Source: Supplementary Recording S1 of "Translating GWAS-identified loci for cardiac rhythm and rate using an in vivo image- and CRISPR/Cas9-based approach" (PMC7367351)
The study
The authors use CRISPR/Cas9 to target nine zebrafish orthologues of six human candidate genes from loci associated with heart rate variability, then film the hearts of live, intact F1 embryos at 2 and 5 days post-fertilization and quantify rhythm and rate automatically.

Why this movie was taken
It is an example recording from the screen, used to illustrate how atrial rhythm was annotated. Embryos carry Tg(acta2:GFP), which labels smooth muscle cells (green) and is used to visualize the beating heart. Embryos were briefly anaesthetised in tricaine, held and oriented by an automated positioning system, and the atrium was filmed with a 40x fluorescence objective. Single panel. Original recordings lasted 30 s at 152 frames/s; many frames in this file are repeats, so its real time base is unsure. The age (probably 2 days) and genotype of this embryo are not stated. No scale bar or clock.

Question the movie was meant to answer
How does the atrium move over the recording, and what is the timing of its contractions?

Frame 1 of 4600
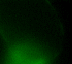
The embryonic zebrafish heart is a two-chambered pump in which blood enters the atrium through the sinus venosus, passes the atrioventricular canal and leaves through the ventricle. In zebrafish generally, pacemaker cells at the venous pole depolarise spontaneously, and gap junctions carry the action potential across the thin atrial myocardium. Calcium entry then drives actomyosin shortening; the wave slows at the canal, so the atrium empties before the ventricle contracts. Autonomic control is still immature at 2 days, so beat timing at that age mostly reflects the pacemaker and the conducting muscle. The screen asks whether disrupting candidate genes alters that timing, causing irregular intervals or pauses.

Here acta2:GFP marks cells with an active smooth-muscle actin promoter, which embryonic heart muscle can also use, so the reporter shows wall position rather than voltage or calcium. A broad, blurred GFP-rich mass, probably overlapping or out-of-focus cardiac muscle, grades into a large dim region bordered by a thin, faint arc. That arc is probably the atrial wall seen edge-on, enclosing a lumen, although the pericardial or body margin could look similar. If it is the atrium, the wide, rounded outline suits a filled chamber, but one frame cannot establish the contraction phase, rhythm or genotype.

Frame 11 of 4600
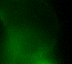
The heart wall has moved as a beating organ's would, probably because the atrial myocardium is shortening and drawing its walls around a smaller lumen. The GFP-rich muscle has spread into the formerly dim region and the thin arc opposite has moved inward, so the dim space is narrower. The spread is already well advanced by frame 9, so the stroke is quick, although repeated frames prevent a speed estimate.

Because the arc moves along with the brighter muscle, a stationary body margin is now less likely and an atrial wall more likely. Underneath, calcium released by an arriving action potential would be driving actomyosin to shorten the cardiomyocytes; GFP reports only where the muscle lies. The brighter side also slides along its length, so ventricular pull or whole-heart rocking could contribute. The arc's fading probably reflects the wall tilting or leaving focus. One stroke cannot yet give a beat interval.

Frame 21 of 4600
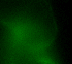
The atrium has probably continued emptying, with its muscle shortening further as the heart shifts in place. The densest GFP has moved farther into the dim space, narrowing what remains of the presumed lumen. The strand on the far side of the muscle mass has moved the opposite way, toward it, so parts of the wall are converging rather than simply drifting together.

The thin wall has become distinct again, supporting the idea that it had tilted or left focus rather than lost GFP. Its lower part has moved inward while its upper part has straightened and moved slightly outward, so the chamber is deforming unevenly. That would fit a contraction wave reaching regions at different times, or ventricular pull and rotation; without a voltage or calcium signal I can't separate these.

Most of the displacement came early in the interval. The apparent hold afterward may come from repeated frames, so it isn't evidence of sustained contraction or a pause. No refilling has appeared, so the cycle remains incomplete.

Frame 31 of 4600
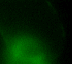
The atrium is now probably relaxing and refilling. The dense GFP muscle has withdrawn from the dim space while the thin wall opposite has moved outward and regained a rounded curve, so the presumed lumen has widened again. Because the two sides separate, whole-heart rocking alone can't explain the change, though it may add to it.

Underneath, relaxing cardiomyocytes would be returning calcium to the sarcoplasmic reticulum through SERCA and exporting some by sodium–calcium exchange. Crossbridges then detach, and venous inflow can stretch the softened wall. The expansion passes through an intermediate shape, with nothing to show a stalled relaxation.

The withdrawing muscle also looks denser and more compact. If it includes ventricle, ventricular contraction could be gathering it and pulling the canal away, helping the atrium fill; overlap or focus could also brighten it. This supports the earlier emptying interpretation, but a beat interval needs the next contraction.

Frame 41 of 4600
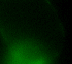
The atrium is probably still filling, but the two sides of the presumed lumen no longer contribute equally. The dense GFP muscle keeps withdrawing and widens the dim space, while the thin wall opposite holds nearly still, its upper part drifting slightly inward. That wall may have almost reached its relaxed position, leaving displacement of the dense side to enlarge the chamber.

Underneath, venous blood could be stretching atrial muscle whose crossbridges have largely detached, with the thin wall's stiffness limiting further bulging. Ventricular contraction could also draw the atrioventricular canal away and help pull blood in, if the dense muscle includes the ventricle. Rocking of the whole heart remains a strong alternative for this one-sided movement.

The muscle now looks dimmer and more diffuse, so its earlier compaction isn't continuing; movement out of view or focus probably explains this better than GFP loss. No new contraction has begun, so the beat interval remains open.

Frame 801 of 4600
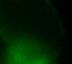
The atrium is still beating with nearly the same stroke as at the start, but slightly more slowly. The dense GFP muscle, the thin wall and the dim presumed lumen return almost to their earlier filled arrangement, with no sign of lasting dilation or clearly weaker motion.

The cycle left open before closed with the next stroke, and 18 strokes have followed frame 41 without a pause. The cycle takes about 41 frames over the first beats and 44–45 by now, so the pacemaker has probably slowed a little; with an uncertain time base I wouldn't convert that to a rate.

In each beat the muscle sweeps into the lumen in about ten frames, then withdraws over more than twice as long while the thin wall re-forms its wide curve. That asymmetry fits near-synchronous activation through gap junctions, followed by slower calcium removal and venous refilling. Withdrawal slows near the end, as filling nears completion.

During withdrawal the muscle briefly shows a dimmer centre between brighter bands, possibly the ventricle or canal with its own lumen. This gathering follows the strokes beat after beat, which keeps ventricular pull plausible.

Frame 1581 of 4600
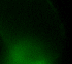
The atrium keeps beating with the same sequence and roughly the same reach, but its beats are coming farther apart. Its muscle and thin wall are again close to the filled arrangement seen before, so excitation is still producing effective contraction. The slightly dimmer GFP could reflect beat phase, focus or mild bleaching, and doesn't show weaker muscle.

In the latest cycle the heart holds nearly still while filled, then the stroke arrives abruptly. The GFP-rich muscle spreads diffusely into the lumen as the thin wall moves inward and fades. Only later, as that wall moves back out, does the muscle gather into a denser mass with a dimmer centre. Its recurrence strengthens the idea that this mass includes the ventricle: it would fill as the atrium empties, then contract after the delay at the canal. Overlapping walls or focus could mimic this.

Seventeen strokes have passed without a dropped beat, yet the cycle has stretched from about 45 to about 49 frames. The contracted part of the beat still lasts about 20 frames, so most of the added time is spent relaxed and filled. That points to pacemaker cells taking longer to depolarise between beats, rather than to slower muscle, though GFP shows only the motion.

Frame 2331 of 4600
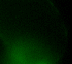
The atrium has stopped beating and sits relaxed and filled. After frame 1581 it made seven more strokes at intervals lengthening from about 51 to 62 frames, the last beginning near frame 1929. That last beat ran its full course: the muscle swept in, the presumed ventricle gathered, and the atrium refilled. No stroke has followed for about 400 frames, six or more of the slowed cycles. Only image brightness flickers, in lumen and muscle alike.

Without strokes to expel blood, the atrium has distended. The thin wall lies roughly 3% farther from the chamber's centre than when the pause began, while the dense muscle has drawn back the other way. Opposite movements argue against a shift of the whole heart and fit venous blood still entering.

The likeliest cause is a sinoatrial pause. Progressive slowing before it favours pacemaker cells that fire ever later and then fall silent, over sudden block of the impulse's exit; failed calcium release or contraction is less likely after a complete last beat, but GFP can't distinguish these. The presumed ventricle is still too, with no visible escape beat. Genotype, immature autonomic control or tricaine could contribute; in 2-day zebrafish embryos, rising tricaine doses weaken wall motion before they slow the heart (PMC2291041).

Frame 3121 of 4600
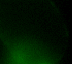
The atrium is still in the same filled standstill. No stroke has occurred since the last note: the GFP-rich muscle stays within about one fifteenth of its usual sweep, and the thin wall keeps its wide curve. An unbroken stop of nearly 1,200 frames, about 19 times the last beat interval, is a sustained arrest rather than a run of missed beats.

The failure is still probably in pacemaker firing or in exit of its impulse to the atrium, though failed excitation–contraction coupling remains possible. No escape beat appears in the presumed ventricle, so no backup pacemaker has taken over.

The atrium has widened a little more. The thin wall lies perhaps another 1–2% farther out and the dense muscle slightly farther back, slower than at the start of the pause, so the chamber is probably nearing its passive filling limit. In zebrafish generally, embryos this young get enough oxygen by diffusion to survive without a working circulation (PMC7838705), so the pause itself need not starve the muscle.

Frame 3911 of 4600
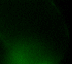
The atrium remains relaxed and filled in one continuous arrest, now close to 2,000 frames long. Neither the thin wall nor the GFP-rich muscle makes a stroke anywhere in this interval, and the presumed ventricle shows no escape beat. Brightness only flickers, in lumen and muscle together.

The wall has moved out by only about another 1%, so distension has nearly levelled off at roughly 5% beyond its position when beating stopped. Besides the wall's passive stiffness, a still ventricle would explain this: without output, arterial and venous pressures even out and venous inflow dwindles.

An arrest this long after gradual slowing suggests a lasting suppression of the pacemaker. In larval zebrafish, switching on inhibitory G-protein signalling in cardiomyocytes stops the heart for about 10 s through inward-rectifier potassium channels (PMC10435233), so strong hyperpolarisation is one possible route, but nothing here reports it. The unchanged posture cannot separate pacemaker silence from blocked impulse exit or failed excitation–contraction coupling.

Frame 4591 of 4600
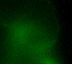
The atrium is beating again, so the standstill was reversible. The first new stroke begins near frame 4044, about 2,115 frames after the last one, and is already broad: the GFP-rich muscle sweeps deep into the presumed lumen, the thin wall moves in, and the presumed ventricle gathers afterward. Fifteen strokes have now begun without a further pause.

The heart restarts at full pace. The first intervals are about 41 and 40 frames, then settle near 39, slightly shorter than the roughly 41 frames when filming began and far shorter than the 50–60 just before the arrest. The regularity and speed suggest that the usual pacemaker has regained control, rather than a slower escape focus. Strong contraction from the first beat makes lasting failure of contraction or calcium release less likely, and favours pacemaker silence or blocked impulse exit, though a transient coupling failure remains possible. GFP cannot show which.

In the latest cycle the wall moved out first as the muscle gathered around a dimmer centre; the muscle then withdrew, leaving a wide, filled chamber. This again fits ventricular contraction following atrial emptying. At its fullest, the thin wall sits slightly inside its standstill position, perhaps because each stroke now interrupts filling.

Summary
In zebrafish generally, pacemaker cells at the venous pole trigger each atrial beat, gap junctions spread the impulse, and calcium-driven shortening empties the atrium. Here acta2:GFP, which this type of transgene expresses in atrial and ventricular muscle at about 2 days (PMC3940907), reports wall position: GFP-rich muscle sweeps into the presumed lumen, the thin wall moves inward, and both then separate as the chamber refills (frames 1–41). A dense mass, probably including the ventricle, gathers after the atrial stroke.

The heart makes 43 strokes before it stops and 15 after it restarts. Beats came about every 41 frames at first, 44–45 near frame 801 and 49 near frame 1581, then about 51–62 frames up to the last stroke, which began near frame 1929. The atrium then stood relaxed and filled until about frame 4044. The three quiet windows therefore belong to one arrest, not repeated pauses. Beating resumed at about 39-frame intervals and continued to the end. If the file spans the original 30 s, the arrest lasted about 14 s and the cycle ran from 0.27 s early to about 0.4 s before the arrest and 0.25 s after it, but repeated frames make this conditional. The implied 220–235 beats per minute is high against reported ranges of 140–190 at 3 days and 135–230 at 5 days (PMC2291041), another reason to doubt the time base or the assumed age.

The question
The movie answers the question clearly for sequence and relative timing, partly for absolute timing. The presumed atrium makes an inward stroke of about ten frames followed by slower refilling (frames 1–41 and about 801, 1581 and 4591). It beats without dropped beats, slows gradually from early in the recording, stops for about 2,115 frames (equivalent to some 50 early cycles), then resumes slightly faster than its original rate. As it slows, the contracted part of the cycle stays near 20 frames and the filled part lengthens. Frames 2331, 3121 and 3911 show the filled standstill, and no stroke intervenes. Rates and seconds remain uncertain. Wall motion shows mechanical arrest but cannot prove electrical silence, and neither genotype nor the cause can be inferred from this embryo.

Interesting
First, intervals lengthen before the arrest, mainly in the filled phase. This could reflect falling pacemaker drive, from tricaine, an intrinsic defect or vagal input, and argues against classic Wenckebach exit block, in which intervals shorten before the pause (PMC12905712). Vagal input is the weaker idea if the embryo is 2 days old, since vagal control of heart rate in zebrafish is first reported at 5 days (PMC13200724). I am confident of the slowing, not its cause. Voltage or calcium imaging at the venous pole, atropine and tricaine dose tests would help.

Second, beating restarts at full rate and reach with no warm-up beyond a first interval or two a few frames long, and no ventricular escape rhythm appears during the arrest. An inhibitory influence may have been released suddenly, while backup pacemakers were immature or also suppressed; inhibitory G-protein signalling in larval cardiomyocytes can stop the heart for about 10 s (PMC10435233). Confidence is good for the restart, low for the mechanism. Optical pacing during arrest would test whether the muscle remained excitable.

Third, the standing atrium distends: the thin wall moves out by roughly 5% and the dense muscle draws back the opposite way, fast at first and then levelling off. Opposite movements make drift of the whole heart unlikely, so continued filling is the best reading. The muscle zone also dims during the arrest and partly brightens again at restart, which fits a change in posture on top of mild bleaching. Stretch might help restart pacing, but in 48-hour zebrafish a 20% acute atrial dilation did not change heart rate (PMC10060984), so this is doubtful. Confidence is good for distension, low for any role in the restart. Red-cell tracking with a second wall marker, plus blocking stretch-activated channels, would test it.

